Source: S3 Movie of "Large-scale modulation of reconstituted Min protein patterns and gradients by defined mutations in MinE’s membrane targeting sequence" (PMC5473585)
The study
The authors purify the E. coli proteins MinD and MinE and mix them with ATP on supported lipid bilayers, either flat or lining cell-shaped PDMS compartments. MinD binds the membrane when it carries ATP; MinE stimulates its ATPase activity and so its release. They ask what MinE's own membrane binding contributes, using MinE mutants.

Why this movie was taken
It shows one compartment containing the mutant MinE L3E, in which a hydrophobic residue of the membrane targeting sequence is replaced by glutamate to impair membrane binding. No living cell is present. Confocal time-lapse, one panel, greyscale: the signal is eGFP-MinD (20% of 1 µM MinD); MinE (1 µM) is not labelled. The membrane lines the compartment wall. Compartments are about 35 µm long, 10 µm wide and 10 µm deep, but look smaller in lower planes. 121 frames over 4 min, so about 2 s per frame (calculated); no clock is printed. Scale bar 5 µm.

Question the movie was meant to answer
How is MinD distributed in the compartment over time with this mutant MinE, and does any pattern repeat?

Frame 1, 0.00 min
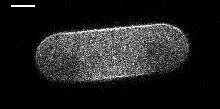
MinD and MinE form a reaction–diffusion system. ATP-bound MinD dimerises, binds the membrane and recruits more MinD, while MinE docks onto it, triggers ATP hydrolysis and sends MinD back into solution, where it must exchange nucleotide before rebinding. In *E. coli*, this cycle carries MinD from pole to pole and keeps the division site at midcell. Wild-type MinE can also hold the membrane through its own targeting sequence, which is thought to let it linger and act on neighbouring MinD. L3E should weaken that grip but leave MinD stimulation possible, so this compartment tests whether binding through MinD alone is enough to organise a pattern.

At this moment MinD is split between membrane and solution, and its membrane coat is uneven. eGFP-MinD lines one long wall almost continuously and reaches round the shoulders of the caps, but on the opposite wall it is clear only along the middle stretch and fades toward both ends. The substantial lumen signal points to a large unbound pool. It is somewhat stronger at mid-length, perhaps partly from MinD on the membrane floor below the focal plane. MinD is therefore not confined to one pole, but a single frame cannot separate a static asymmetry from one phase of a moving pattern.

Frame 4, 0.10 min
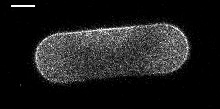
MinD is turning over fast, and its coat is travelling: in about 6 s it extends from the ends of the coated long wall round both caps, while the mid-length patch opposite is lost. The starting asymmetry was therefore a phase of a moving pattern. Each cap fills in order, from the shoulder beside the coated wall, over the tip, to the far shoulder, so MinD now lines nearly its whole curve. The patch meanwhile shrinks from its ends inward and is gone. The opposite wall keeps its coat along most of its length but has begun to thin near one shoulder.

MinE L3E therefore probably still drives MinD off the membrane. Retreat from the patch edges would fit MinE acting most strongly there, though MinE is unlabelled. Freed MinD likely exchanges nucleotide and rebinds at the advancing edges of the coat, where bound MinD recruits more and MinE may be sparse. The mid-lumen haze dims with the patch, supporting a contribution from floor-bound MinD. Gain at both poles together is not simple pole-to-pole switching; whether it repeats is still unknown.

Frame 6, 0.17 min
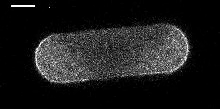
MinD is now switching from one long wall to the other, with both poles as the starting point for the new coat. Along the wall that was still coated, MinD clears from the ends toward mid-length, holding on briefly in the middle before going within about 4 s, just as the first patch did. Meanwhile the previously emptied wall gains MinD from both caps inward, leaving the thinnest coat near mid-length. The caps stay coated, but their shoulders next to the clearing wall thin.

MinE L3E thus probably can still clear MinD in an ordered sequence, although MinE itself is not seen. Freed MinD likely crosses the roughly 10 µm width in a second or so, exchanges nucleotide and joins MinD at the edges of the cap coats, where recruitment would extend them inward. Recoating of a wall emptied seconds earlier is the first hint of side-to-side oscillation, but a full cycle has not yet been seen.

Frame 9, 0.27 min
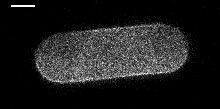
MinD is now leaving the caps and returning to mid-length, so its pattern alternates between poles and middle as well as between walls. The recoating wall fills its thin mid-length stretch over about 4 to 6 s. Over the same seconds the caps clear from the shoulders beside the emptied wall, round the tips toward the coated wall, and most of their MinD is gone. The mid-lumen haze recovers first beside the recoating wall and about 4 s later beside the emptied wall, where a faint new coat appears along the middle, away from both caps.

MinE L3E is thus probably sweeping MinD off in a directed sequence despite its weakened membrane grip. The new coat shows that extension from the caps is not the only route. The order of the haze suggests that MinD reaches this wall across the floor or roof; fresh binding where MinE has dropped remains possible, as neither surface is resolved. The layout resembles the first frame with the walls exchanged, but this patch is growing rather than shrinking, so no full cycle has been shown.

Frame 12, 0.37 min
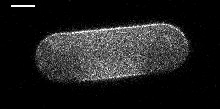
MinD has now returned to nearly its starting layout, on the same walls, completing a first visible cycle in about 22 s. The new coat that began at mid-length spreads outward along its wall, brightens, and rounds both shoulders within about 6 s, reaching further round one cap than the other. Meanwhile the opposite wall loses MinD from its cap ends inward, keeping only a middle stretch that, as in the first frame, is in retreat.

Recruitment by bound MinD probably drives the spreading, while MinE L3E, still able to stimulate release, probably erodes the older coat from its edges. The two walls fill differently: this one from mid-length outward, the other earlier from the caps inward. That suggests a travelling pattern around the three-dimensional membrane rather than a simple side-to-side flip, although floor and roof are not resolved. One recurrence supports oscillation without strong MinE membrane binding; further cycles must show that it is regular.

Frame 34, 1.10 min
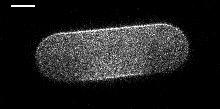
MinD is holding a stable oscillation, repeating the same route rather than settling down or drifting. MinD's layout matches at 0.37, 0.73 and 1.10 min, so two further cycles fit the earlier period of about 22 s. In the last one, MinD again leaves the mid-length patch while filling both caps, clears the opposite wall from its ends, recoats the patch's wall from the caps inward, and finally reappears on the emptied wall as the caps clear. The two walls keep their roles and the order never reverses.

The coat returns at similar strength, so ATP and active protein are probably not yet limiting. MinE L3E therefore supports regular MinD patterning without full-strength membrane binding, although any residual grip is not measured here. Docking on MinD, stimulated release and delayed nucleotide exchange may be enough. The fixed roles of the walls probably reflect a phase-locked wave rather than random nucleation each cycle. Geometry may guide its path, but the two long walls have the same shape, and other L3E compartments of similar shape in this study show rotating, travelling or pole-to-pole patterns, so the starting conditions probably chose which wall leads.

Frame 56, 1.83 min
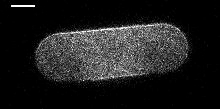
MinD is still cycling by the same route, and the oscillation shows no clear damping: two more cycles have returned it to essentially the 1.10 min layout. The mid-length patch is now a little weaker but the caps are no fuller, so nothing suggests a change of rhythm, and the period stays near 22 s within the 2 s sampling limit.

The latest cycle strengthens the case for a three-dimensional wave. As MinD leaves the mid-length patch, the lumen haze dims beside that wall first. About 4 to 6 s later the dim zone has reached the opposite wall, just as its last coat goes, while haze returns beside the wall being recoated. The haze then brightens across mid-length to the emptied wall as a coat reappears there. Freely diffusing MinD should even out across the width faster than this, so the moving haze probably includes MinD on the floor or roof. MinE L3E, unseen, probably follows as the clearing front, and steady ATP turnover keeps the cycle going.

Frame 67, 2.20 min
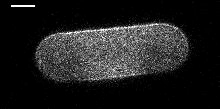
MinD completes one more cycle in about 22 s and returns to the same layout, so the oscillator is still stable. The mid-length patch is as strong as at 1.83 min, and a period near 22 s fits six cycles since the first frame.

The two caps fill and empty nearly together, unlike the alternating poles of *E. coli*. About 14 s into this cycle the signal round the walls is near its lowest, yet only about 15% below its peak. MinD still covers the cap sides next to the recoating wall and lines most of that wall, where the haze is also stronger. About 2 to 4 s later, MinD is back along the wall that had been empty. New coats thus grow while old ones dissolve, as expected if released MinD is steadily recycled rather than collecting in solution. The emptied wall stays bare for several seconds, perhaps until residual MinE L3E falls; rapid rebinding to MinD may partly replace its weakened membrane grip, as earlier modelling allows (PMC3854456).

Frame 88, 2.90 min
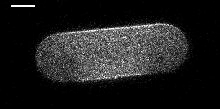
MinD is still oscillating by the same route at similar strength. Two more cycles bring it almost back to the 2.20 min layout. The mid-length patch now reaches slightly further along its wall and the caps are weaker, which fits sampling about 2 s before the second 22 s cycle completes rather than a change in rhythm.

In the latest cycle, the haze inside the compartment follows the nearest membrane: it dims at mid-length while it brightens in both coated caps. Freely diffusing MinD would blur such differences within seconds, so MinD on the floor or roof probably contributes much of this signal.

With both poles filling while mid-length empties, MinD fits roughly one full wavelength along the compartment, compared with about half in pole-to-pole oscillation, which is what the study's wild-type MinE gives in a compartment of nearly the same size. Weakened MinE membrane binding might shorten the pattern, for instance by limiting how long MinE lingers after MinD leaves. Another L3E compartment in the study also runs pole to pole, so the mutation alone does not fix which pattern forms.

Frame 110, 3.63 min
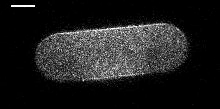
MinD is still running the same oscillation after about ten cycles. The layout 44 s on, two periods of about 22 s, nearly matches that at 2.90 min, with a slightly fuller coat round one shoulder, within normal sampling differences. The average coat is about a tenth weaker than at the start, but MinD still swings almost as deeply between bound and cleared, so the oscillator is not visibly running down.

The latest cycle shows how fast the fronts travel. The fully coated wall clears almost at once, its middle only about 3 s after its ends. The coat takes much longer to go round each cap and along the opposite wall to its middle, at about 1.7 µm/s, several times faster than the 0.1–0.6 µm/s reported on flat membranes (PMC6803595). Membrane-bound MinD diffuses too slowly to slide that far. Local release and rebinding, fed by fast diffusion in solution, must therefore carry the pattern, and MinE L3E probably still times the release.

MinD visits mid-length as well as both poles each cycle, and its time average is no lower at mid-length than toward the poles. In a cell, such a pattern would probably not mark one clear midcell division site.

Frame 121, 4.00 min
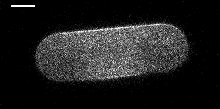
MinD completes another cycle in 22 s and returns to its 3.63 min layout, so the oscillation has run for about eleven cycles with only a slight weakening of the coat. MinD again leaves the mid-length patch while filling both caps, then clears the opposite wall. Both caps peak about 8 to 10 s in, before MinD recoats the first wall from its ends and then reappears along the emptied wall as the caps clear.

Over the whole run, MinD circulates in two mirror-image loops, one in each half. Each crosses mid-length from one wall to the other, runs outward, rounds its cap and returns along the patch's wall, where the two fronts meet. The loops turn in opposite senses about steady points just inside each cap. The crossing is read from the haze, probably MinD on the floor or roof.

MinE L3E thus sustains a regular, repeating MinD pattern here. Strong MinE membrane binding seems dispensable for oscillation itself, although residual binding is unmeasured. The study's wild-type compartment of nearly the same size instead oscillates pole to pole about every 134 s, so weaker MinE binding may speed the cycle, but one compartment of each cannot settle it.

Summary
MinD and MinE L3E form an ATP-driven oscillator. MinD binds the membrane and recruits more MinD. MinE, unlabelled here, probably triggers its release, and freed MinD exchanges nucleotide before rebinding elsewhere.

At 0.00 min MinD coats one long wall and a shrinking mid-length patch on the other. By 0.10 min the patch has cleared and the coat has run from the first wall round both caps. Around 0.17 min MinD clears the first wall and recoats the other from the caps inward. At 0.27 min the caps are clearing; haze has spread across mid-length and a faint coat appears along the middle of the emptied wall, then spreads outward. By 0.37 min the starting layout is back.

MinD repeats this route in the same order about eleven times by 4.00 min, every 21.8 s. The coat weakens by only about a tenth. Fronts round the caps and along the second wall move at about 1.7 µm/s, too fast for membrane-bound MinD to slide, so release, diffusion in solution and rebinding must carry the pattern. Full-strength MinE membrane binding is apparently not needed for this.

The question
MinD does repeat a pattern. It alternates between mid-length and both caps, while the two long walls fill out of step. The wave runs outward along one wall, round both caps together, and meets at the middle of the other wall. The frames at 0.10, 0.17 and 0.27 min show this route, and 1.10, 2.90 and 4.00 min show returns close to the start. The kymograph shows evenly spaced coatings of one wall about every 22 s throughout.

The movie answers clearly that MinD oscillates regularly with MinE L3E in this compartment. It answers only partly how MinD is distributed, because floor and roof are unresolved. By itself it cannot show what the mutation changed. In the study's wild-type compartment of nearly the same size, MinD oscillates pole to pole about every 134 s. Other L3E compartments rotate, carry travelling waves or run pole to pole, with periods of roughly 17–72 s. All are faster than wild type, but these are single examples, MinE is unlabelled and residual membrane binding is unmeasured.

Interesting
1. MinD seems to circulate in two mirror-image loops, turning in opposite senses about steady points just inside each cap. In the study's rotating L3E compartment the two loops turn in the same sense. Rotating spirals are also common in confined chambers with wild-type MinE, depending on chamber size (PMC5217063). I am confident of the timing along the walls; the crossing over floor or roof is inferred from haze. Fast volumetric imaging, with wild-type and L3E MinE in compartments of several sizes, would test geometry against mutation.

2. At mid-length, each wall holds MinD for about 13 s and is bare or faint for about 9 s; loss is abrupt, onset more gradual. MinE may build to a threshold and then clear the coat cooperatively. I am confident of the uneven timing, less so of the cause. Labelled MinE and a concentration series would test it.

3. Lumen haze rises and falls with the nearby coat. In the wild-type movie the haze drops within a few micrometres at the coat's edge and that step lasts tens of seconds, which free diffusion should blur. Floor or roof MinD is therefore the likely main source, though continual release and uptake could add gradients in solution. Z-stacks and fluorescence correlation measurements would separate them.

